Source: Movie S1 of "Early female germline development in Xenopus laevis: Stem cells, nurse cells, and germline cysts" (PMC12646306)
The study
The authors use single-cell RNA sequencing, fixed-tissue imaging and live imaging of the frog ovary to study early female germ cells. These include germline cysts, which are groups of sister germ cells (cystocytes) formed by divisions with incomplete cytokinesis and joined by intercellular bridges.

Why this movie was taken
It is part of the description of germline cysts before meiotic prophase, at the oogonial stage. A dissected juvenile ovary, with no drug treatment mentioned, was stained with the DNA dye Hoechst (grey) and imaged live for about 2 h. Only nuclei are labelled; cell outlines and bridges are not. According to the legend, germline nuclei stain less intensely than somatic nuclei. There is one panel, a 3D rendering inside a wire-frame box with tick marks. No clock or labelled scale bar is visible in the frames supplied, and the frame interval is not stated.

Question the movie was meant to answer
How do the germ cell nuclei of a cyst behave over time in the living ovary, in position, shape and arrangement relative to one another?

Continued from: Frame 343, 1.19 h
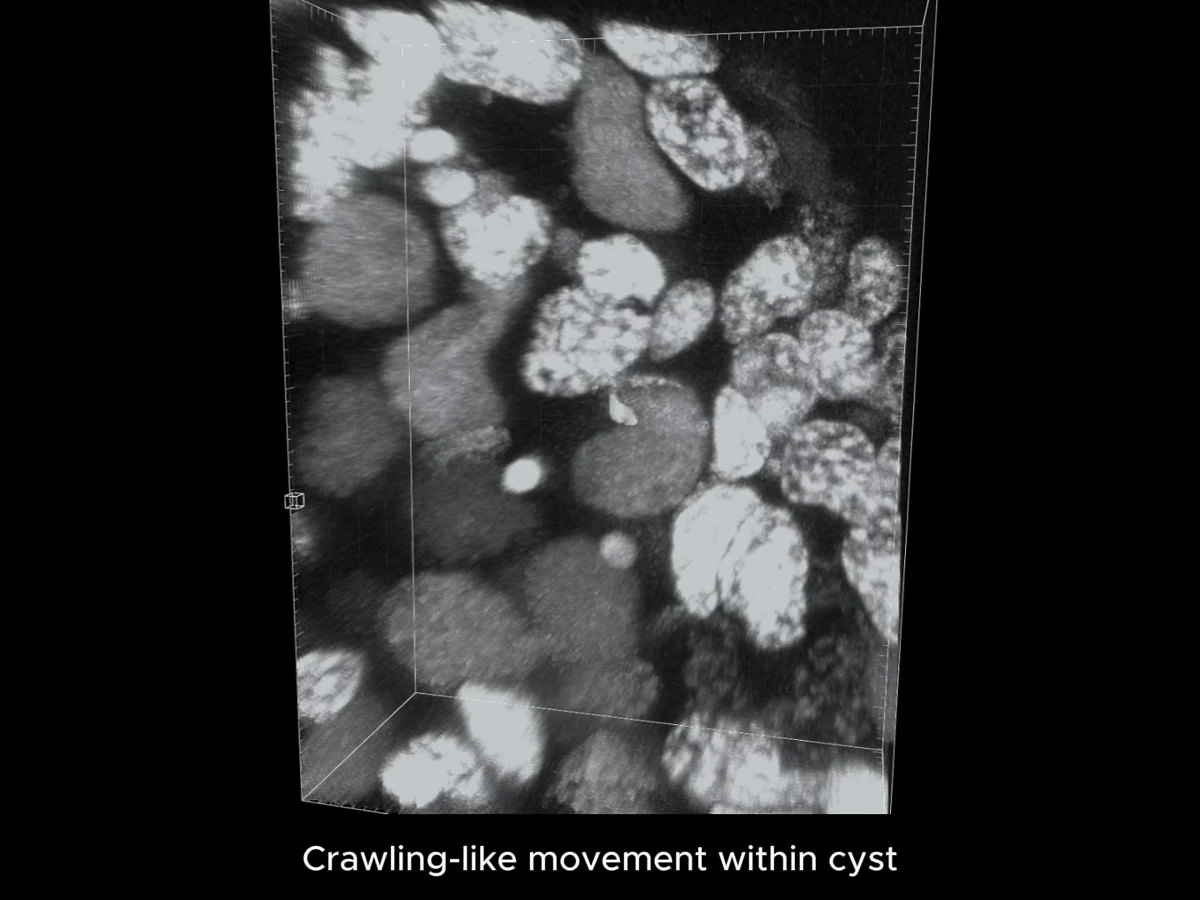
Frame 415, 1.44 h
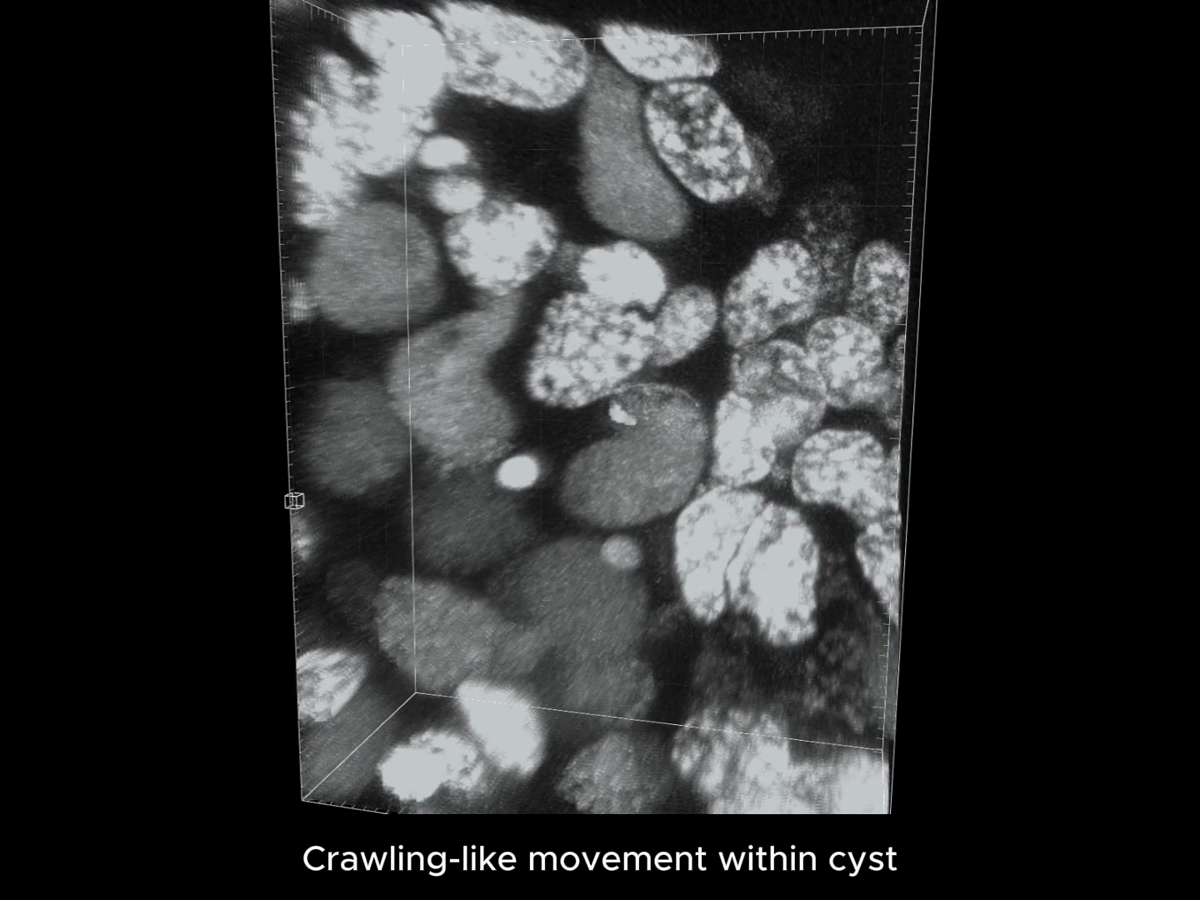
The smooth lobe beside the inner somatic cluster keeps advancing into the free space, at less than half its earlier rate. It gains about a tenth of a nuclear width on the nearest somatic nuclei, its far side stays nearly fixed, and the notch around the small DNA wedge opens. The clumped somatic nuclei shift slightly the other way, which argues against simple carriage by the tissue. Coarse speckle stays confined to the part nearest the cluster, so a smooth nucleus sliding out from under another remains as plausible as one nucleus bending.

The crossing nucleus nearly stalls. Its front gains only a few percent of its length beyond tissue drift, and its arm still reaches the flanking somatic nucleus. Dim signal beside the arm clears after about 1.3 h, so the arm stands out as a curve with a notch, but it has hardly withdrawn. The trailing part is probably still held in the constriction, or the driving force is pausing. A small dark pocket in its body may be a nucleolus.

Deeper down, one germ nucleus tapers and then shortens as its neighbour appears to broaden toward it, perhaps by overlap in depth. The once-lobed nucleus slims further at its outer end. No chromosomes segregate.

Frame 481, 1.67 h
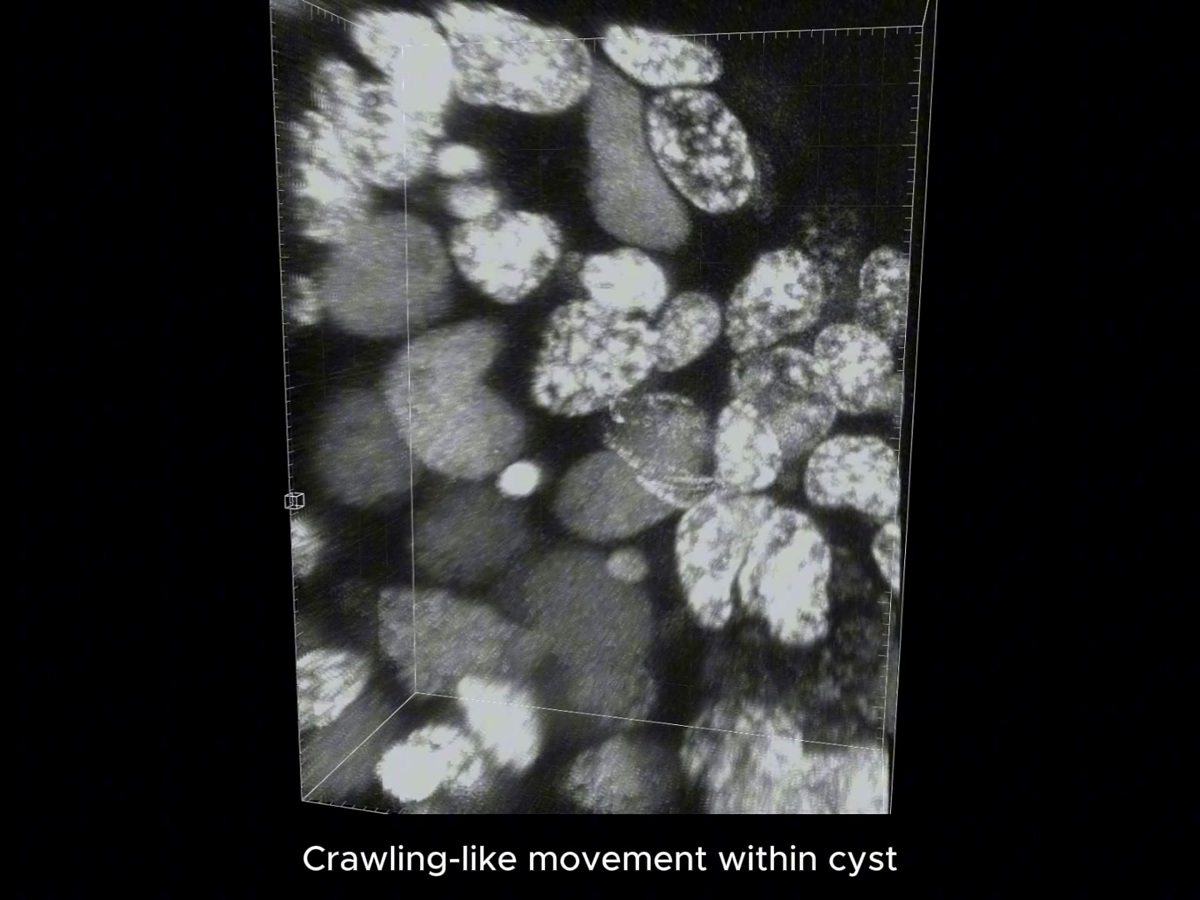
The crossing germ cell nucleus is nearly free of the somatic gap. The curved arm it still held there shortens into a blunt, broad shoulder, mainly after 1.55 h, while the flanking somatic nuclei keep their spacing. The pliable nucleus is probably pulling its trailing part into the main body, by cytoskeletal force or recoil; small tissue drift cannot explain the change in shape.

The smooth lobe keeps creeping into the free space at about its recent slow rate, gaining roughly another tenth of a nuclear width on the nearby somatic nuclei. From about 1.59 h, speckled, DNA-bright lines run across the bean from the shrinking wedge, and by 1.67 h they separate a dim, granular upper part from the smooth lobe. These could be envelope folds rich in peripheral chromatin, but the edge of a thin nucleus lying over the lobe, clipped by the imaged volume, seems likelier. The wedge joins this edge, so it is probably part of that overlying nucleus, and overlap has contributed to the bean shape. The lines are not condensed chromosomes segregating, so division is not supported.

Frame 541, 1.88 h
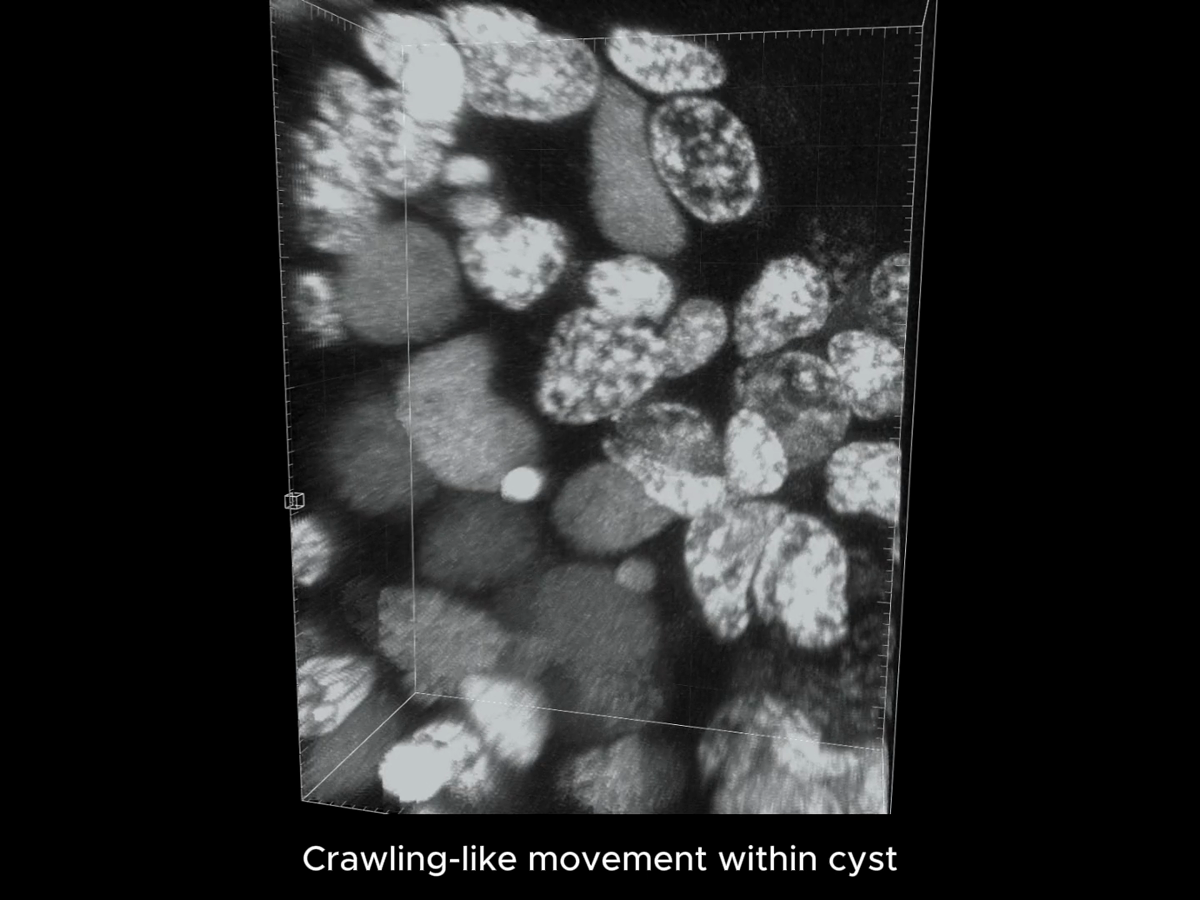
The thin DNA-bright edge across the bean is resolving into part of a somatic nucleus. From about 1.74 h it thickens into a clumped band, while a dim, granular cap persists on its other side. The smooth lobe beyond it now reads as a separate, probably germline nucleus, tapering beneath the band and still creeping slowly into the free space against the tissue drift. The bean was therefore probably at least partly two overlapping nuclei, with the germ nucleus sliding out from under the somatic one rather than simply bending. Coarser granules also appear over a neighbouring pale nucleus, so somatic material is probably drifting back into the imaged volume. The band shows no chromosome segregation, so mitosis remains unsupported.

The crossing germ cell nucleus keeps its blunt shoulder and notch, shifting only slightly more than its surroundings, toward the condensed body. Its fast shape change has paused, perhaps because the constriction no longer deforms it. Deeper down, a tapered germ nucleus draws back its point from its neighbour, although overlap could contribute.

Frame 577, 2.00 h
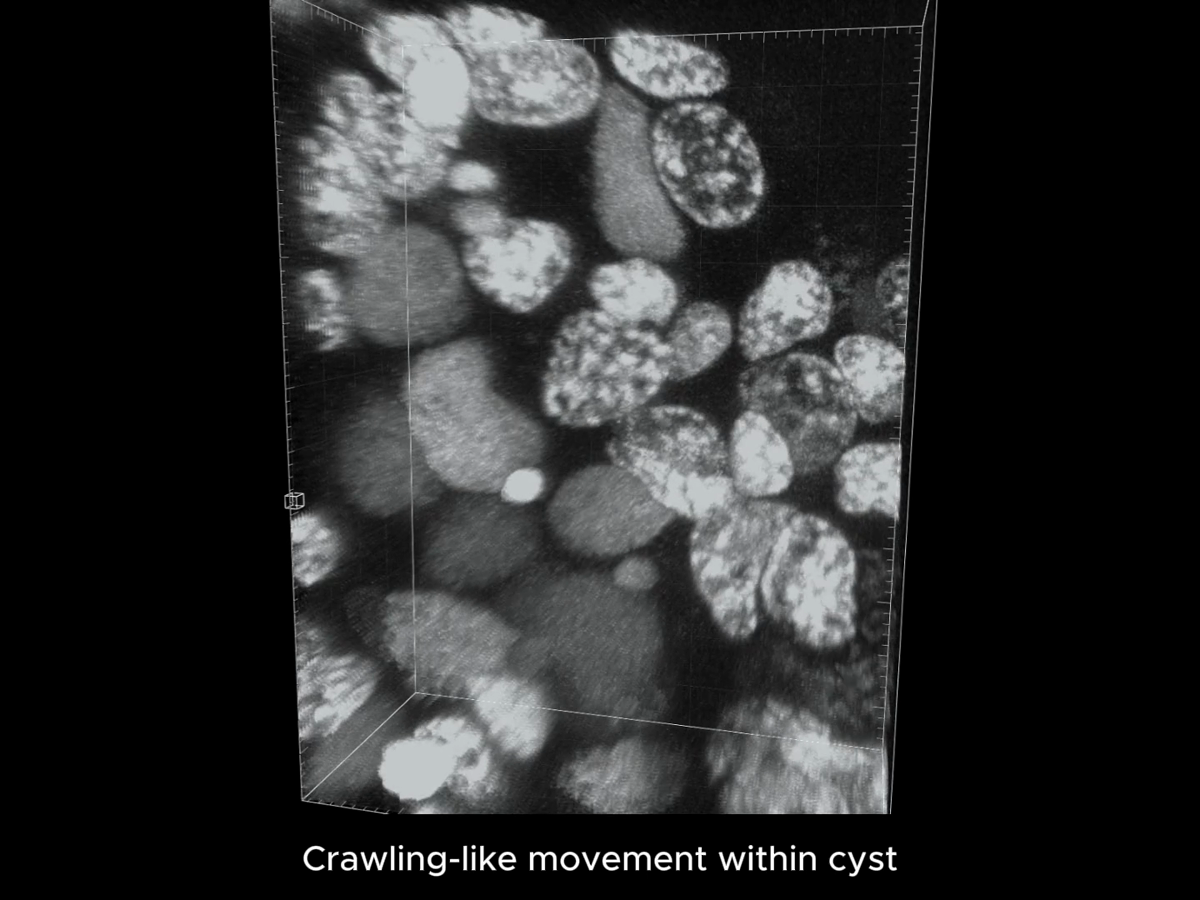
The germ cell nuclei are mostly holding their shapes as the film ends, while the whole field drifts slightly in one direction. The crossing nucleus keeps its shoulder and notch beside the condensed body, so its pause continues; relief from the constriction remains a plausible explanation, but a lull in cytoskeletal force would look the same.

The dim cap beside the somatic band gradually fills with bright granules, most clearly after 1.94 h, until cap and band read as one clumped somatic nucleus. This supports two overlapping nuclei rather than one bent one, with more somatic chromatin probably entering the imaged volume. The smooth, probably germline nucleus beneath shifts slightly toward the condensed body, against the drift, so some independent movement persists. No chromosomes segregate.

Across the two hours, the film shows local, intermittent and partly reversible nuclear movement and deformation. Without labelled membranes or bridges, it cannot establish whole-cell crawling or which nuclei share a cyst.

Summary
Oogonia in this juvenile ovary lie among somatic cells. In cysts, bridges connect sister germ cells, yet their nuclei can still shift and deform. The pale germ cell nuclei changed shape within minutes, while several neighbours barely moved. The lobed nucleus at the somatic border smoothed and rounded by 0.15 h. Its rod-like look at 0.52 h was mostly a dimmer, slender nucleus lying end to end with it, but it had truly lengthened by 0.94 h and stayed long to the end. A second germ nucleus pushed a projection between somatic nuclei at 0.52 h and was mostly through by 0.94 h. It nearly stalled with an arm still in the gap, drew that arm in between about 1.55 and 1.67 h, then held its shape. Deeper nuclei approached, separated, tapered and rounded. An apparent bean-shaped nucleus (1.19 to 1.67 h) was at least partly two nuclei: a smooth, probably germline one crept out from beneath a thin slice of a somatic one. I saw no chromosome segregation, and no rod-like chromosomes such as those in this study's film of mitotic prophase, so division does not explain these changes. Cytoskeletal force on soft nuclei is the likeliest cause, but Hoechst cannot show it, and tissue drift and changing depth contributed to some apparent changes.

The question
The movie answers this partly. It clearly shows that germ nuclei change shape, shift locally and rearrange relative to neighbours, in bouts rather than steadily. The best evidence is the crossing nucleus: between somatic nuclei at 0.38 h, mostly past them with a narrow tail at 0.94 h, still curved into the gap at 1.44 h, and compact with a shoulder at 2.00 h. Flanking somatic nuclei moved little during the crossing and kept their spacing from 0.94 h on, so drift alone fails. The border nucleus, compared across 0.38, 0.94 and 2.00 h, shows lasting elongation. "Crawling-like" describes this motion, but without membranes or bridges the movie cannot separate cell crawling from nuclear movement, or prove cyst membership.

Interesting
1. The germ nucleus crossing the somatic gap became narrow and then broadened. It may have a soft envelope, perhaps low in A-type lamins, letting an oogonium pass between somatic cells. Lamin A is absent from Xenopus eggs, and adding it to nuclei assembled in egg extract makes them rounder by opposing nuclear F-actin (PMC9377710); whether oogonia resemble eggs is a guess. I am confident of the deformation, not its cause. Membrane and lamin labels, with separate actomyosin and microtubule inhibition, would test it.

2. The border germ nucleus was about twice as long as wide at 0.94 h and about 2.7 times by 2.00 h, while several deeper nuclei stayed rounder. Contact with somatic cells might shape or anchor it. Confidence is low to moderate, since one nucleus carries the comparison and neighbours partly cover its end. Quantifying nuclear shape against somatic contact, then disrupting adhesion, would test this.

3. One small condensed body deep among the germ nuclei stays at the display ceiling until about 0.7 h, then falls to about two-thirds of that by 2.00 h, while another stays at the ceiling. It could be a dying nucleus whose DNA is being degraded, perhaps after engulfment. Most pale germ nuclei nearby do not dim, which argues against general bleaching, but clumped somatic nuclei also lose some brightness and depth could contribute, so confidence is low. Caspase, TUNEL and lysosome labels, with volumetric tracking, would distinguish these.

